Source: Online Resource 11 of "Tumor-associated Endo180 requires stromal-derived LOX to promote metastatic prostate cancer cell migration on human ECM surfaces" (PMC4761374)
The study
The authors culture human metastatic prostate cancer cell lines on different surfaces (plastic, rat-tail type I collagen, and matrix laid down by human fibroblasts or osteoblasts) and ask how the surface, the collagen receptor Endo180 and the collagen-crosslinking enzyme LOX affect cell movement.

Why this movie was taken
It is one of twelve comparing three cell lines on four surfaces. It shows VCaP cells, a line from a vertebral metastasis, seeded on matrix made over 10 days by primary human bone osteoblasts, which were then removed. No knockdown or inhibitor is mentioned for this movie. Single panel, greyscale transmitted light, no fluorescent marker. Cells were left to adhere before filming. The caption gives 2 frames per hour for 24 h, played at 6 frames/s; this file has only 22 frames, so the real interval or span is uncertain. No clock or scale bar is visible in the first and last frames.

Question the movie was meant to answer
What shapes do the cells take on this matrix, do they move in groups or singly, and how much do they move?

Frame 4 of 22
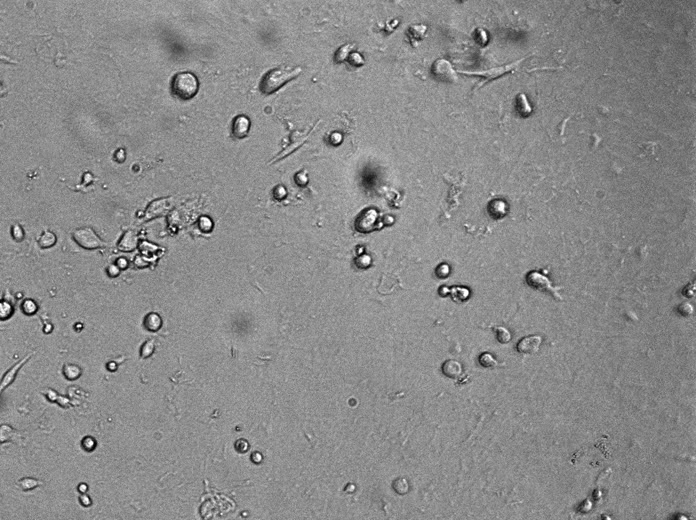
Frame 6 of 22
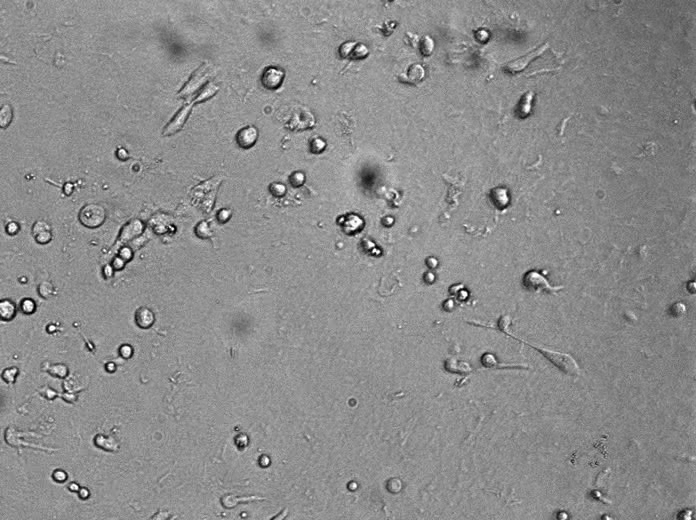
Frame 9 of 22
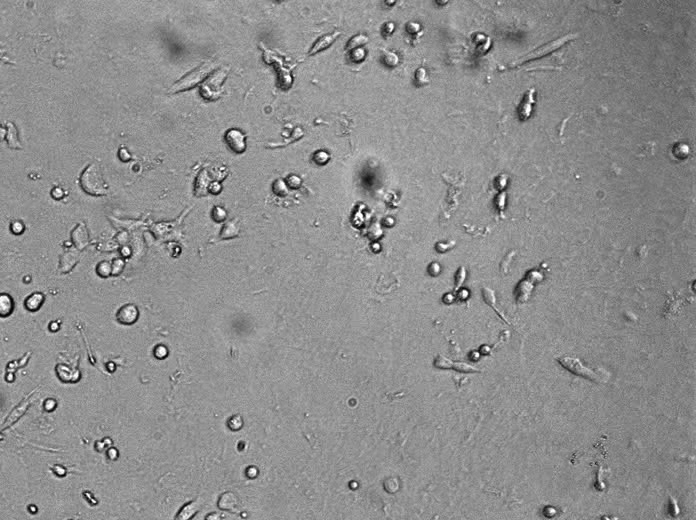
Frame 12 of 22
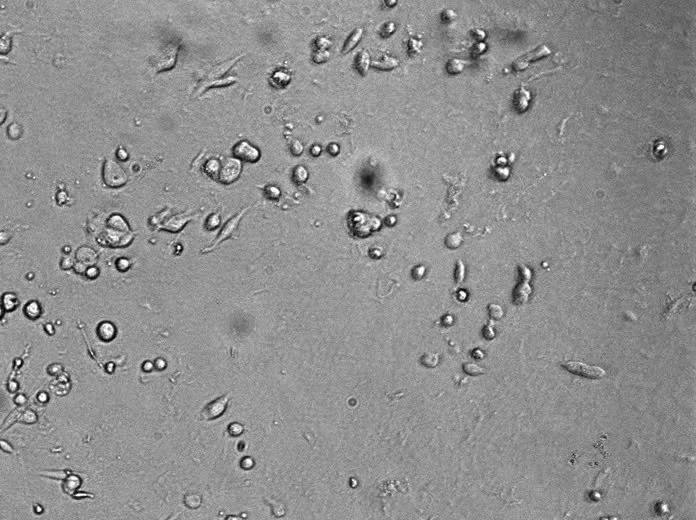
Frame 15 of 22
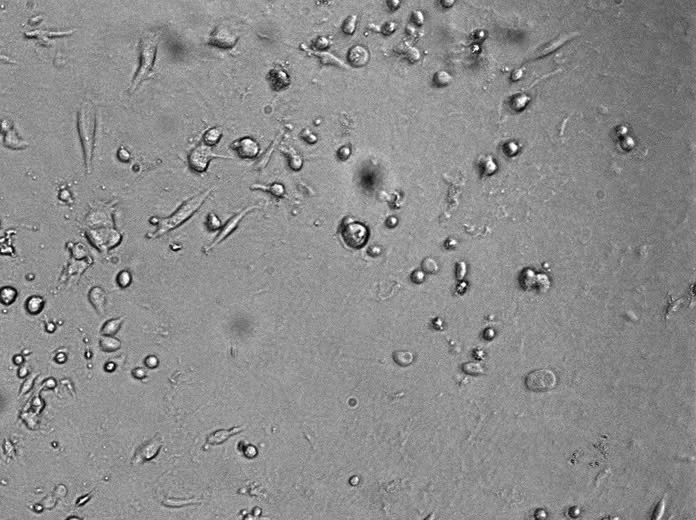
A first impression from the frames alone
Cells leave persistent textured footprints where they had been attached. Seen: the tapered cell loses contrast at frame 3. A compact round cell lies a short way below by frame 4, and a granular patch stays at the old site to the end. When the upper member of the round pair appears to leave around frames 12-13, a faint oval mark becomes visible at its place and also persists. Inference: cells may round by tearing off membrane and adhesions, or may have changed the matrix beneath them. In other cells, retraction fibres and migrasomes remain after departure. Similar static patches present from frame 1 could be older footprints. The notes call such threads matrix or osteoblast remnants and do not link them to departing cancer cells.

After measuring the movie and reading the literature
Marks at departed cell sites: probably uncovered, not left
Faint marks stay where two prostate cancer cells had sat, but one was already partly visible before its cell left, and places that cells had vacated were no more textured than places before cells arrived, so the marks are most simply older matrix or residue coming into view; for the other mark this cannot be settled.

Do prostate cancer cells that round up on osteoblast matrix leave an imprint, or uncover what they were sitting on? The direct test, seeing the same spot before any cell attached, is not possible in this movie. What follows is indirect.

Both marks are real. At the first site a tapered cell rounds and shifts between frames 3 and 4, leaving a granular patch that stays almost to the end (r 0.86-0.95, frames 7-21). The cell covered 78-88% of it beforehand. A streak joined to its lower end was already visible, but a fringe on its right was not. This site is undecided.

At the second site the oval mark is not wholly new at frames 12-13. Its lower-right half already shows beside the cell in frame 1 (r 0.86) and firmly in frames 7-12 (0.93-0.98). Agreement is poor in frame 4, and a stricter pixel test is weaker (0.12-0.76), so I claim only that part of the mark predates departure.

Is there a general effect? Places vacated by cells carried strong texture in 6 of 31 cases. Against never-occupied ground that is more than expected (6.5%), which speaks for footprints. But places that cells had not yet reached were just as textured, 21 of 87 (Fisher p 0.80). Texture and cells therefore tend to share locations irrespective of order. Among 73 places that were clear, then visited, then clear again, none gained half of the first site's texture, while an implanted copy was recovered at all 73. Few visits were long: 8 lasted five frames or more, with no gains. Long attachment is thus barely tested.

Cells do drop material. Granules remain at several spots in this movie, and one DU145 cell left a cluster that faded over about ten frames. These are discrete particles rather than a lasting cell-sized texture. On plastic and collagen the six top departures viewed showed no footprint. Mean texture change under visits was raised on both stromal matrices, though not in the osteoblast median, so remodelling is neither shown nor excluded.

The paper does not mention or plot such marks; Figs 1, 2, 3 and 5 were viewed. Long-lived footprints, retraction fibres and stromal tracks are known elsewhere; the nearest is PMC8257581.

Conclusion, inferred: unmasking, about 65% at the first site and 80% at the second. A true deposit at the first site, one cell, remains possible and would be a known kind of event.

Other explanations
(a) Membrane, adhesion or retraction-fibre remnant from the departing cell: about 30% for site 1, 12% for site 2. For: cell-sized patch 78-88% under the cell, right fringe appears only after departure, known in other cells. Against: no excess at 31 vacated places over 87 pre-arrival places; no cell-shaped residue at the 6 top departures viewed on plastic and collagen. Plastic and collagen vacated sites did score above never-occupied ground (plastic median 5.5e-5 against 3.1e-5, n=10; collagen 90th percentile 3.2e-4 against 1.3e-4, n=32), but the hits viewed were other cells or background.
(b) Matrix rearranged by cells: about 5% for site 1, 8% for site 2. For: mean texture change under visits exceeded nearby ground in VCaP on osteoblast (27 patches; 1.2e-4 against 0.7e-4) and fibroblast matrix (22 patches; 2.3e-4 against 1.5e-4), not on plastic or collagen. Against: osteoblast medians near equal (0.69e-4, 0.61e-4), net texture gain indistinguishable from zero, DU145 on osteoblast matrix not distinguishable (51 patches), patches not independent. Fibroblast medians do differ (1.9e-4, 1.2e-4), so this is open there.
(c) Debris dropped by cells: seen, but as discrete granules (main movie; DU145 cluster fading over frames 11-22), unlike site 1.
(d) Dust or drift: rejected, since both marks reproduce frame to frame after registration and are absent as fixed spots in other movies' medians viewed.

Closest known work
Nearest opened: PMC8257581 (passages): motile cells leave long-lived physicochemical footprints. Same idea; it demonstrates deposition with conditioned substrates on micropatterns, which this movie cannot.
PMC10165398 (passages): HeLa cells leave retraction fibres when rounding in mitosis or under Accutase. Same proposed mechanism, different cells and labelled imaging.
PMC10431708 (passages): fibroblasts leave membranous tracks to which cancer cells prefer to adhere; osteoblast tracks are mentioned. Relevant to the reverse order, residue first and cancer cell second; differs in not being detergent-treated.
Abstracts only: PMC9786993, PMC11473597 (migrasomes); PMC9091308 (vesicle-rich trails); PMC4484459 (prostate cancer large oncosomes).
Left as new: nothing demonstrated; at most one undecided patch (1 cell).

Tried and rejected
A first pixel census suggested 2.7-fold more texture change under visits (1.37e-4 against 0.50e-4); matching reduced it to equal medians in this movie. The half-site-1 cut (about 1.0e-3) missed the real DU145 granule cluster (8.1e-4, though top of 226), so the 0 of 73 excludes strong patches only. Median texture in those 73 visits rose slightly, 1.51e-4 to 1.75e-4. Relaxed cut of 5e-4: VCaP osteoblast 1 of 56, DU145 4 of 205 (6 losses), PC3 0 of 112, plastic 1 of 20, collagen 0 of 125, fibroblast matrix 4 of 38 (2 losses); those viewed were debris, a stationary cell or ambiguous texture. A finer grid gave 2 of 57 in the main movie. My earlier statement that vacated ground equals never-occupied ground held for medians but not for the strong tail; the pre-arrival control was added for this reason. A check returned nothing and was repeated as a check.

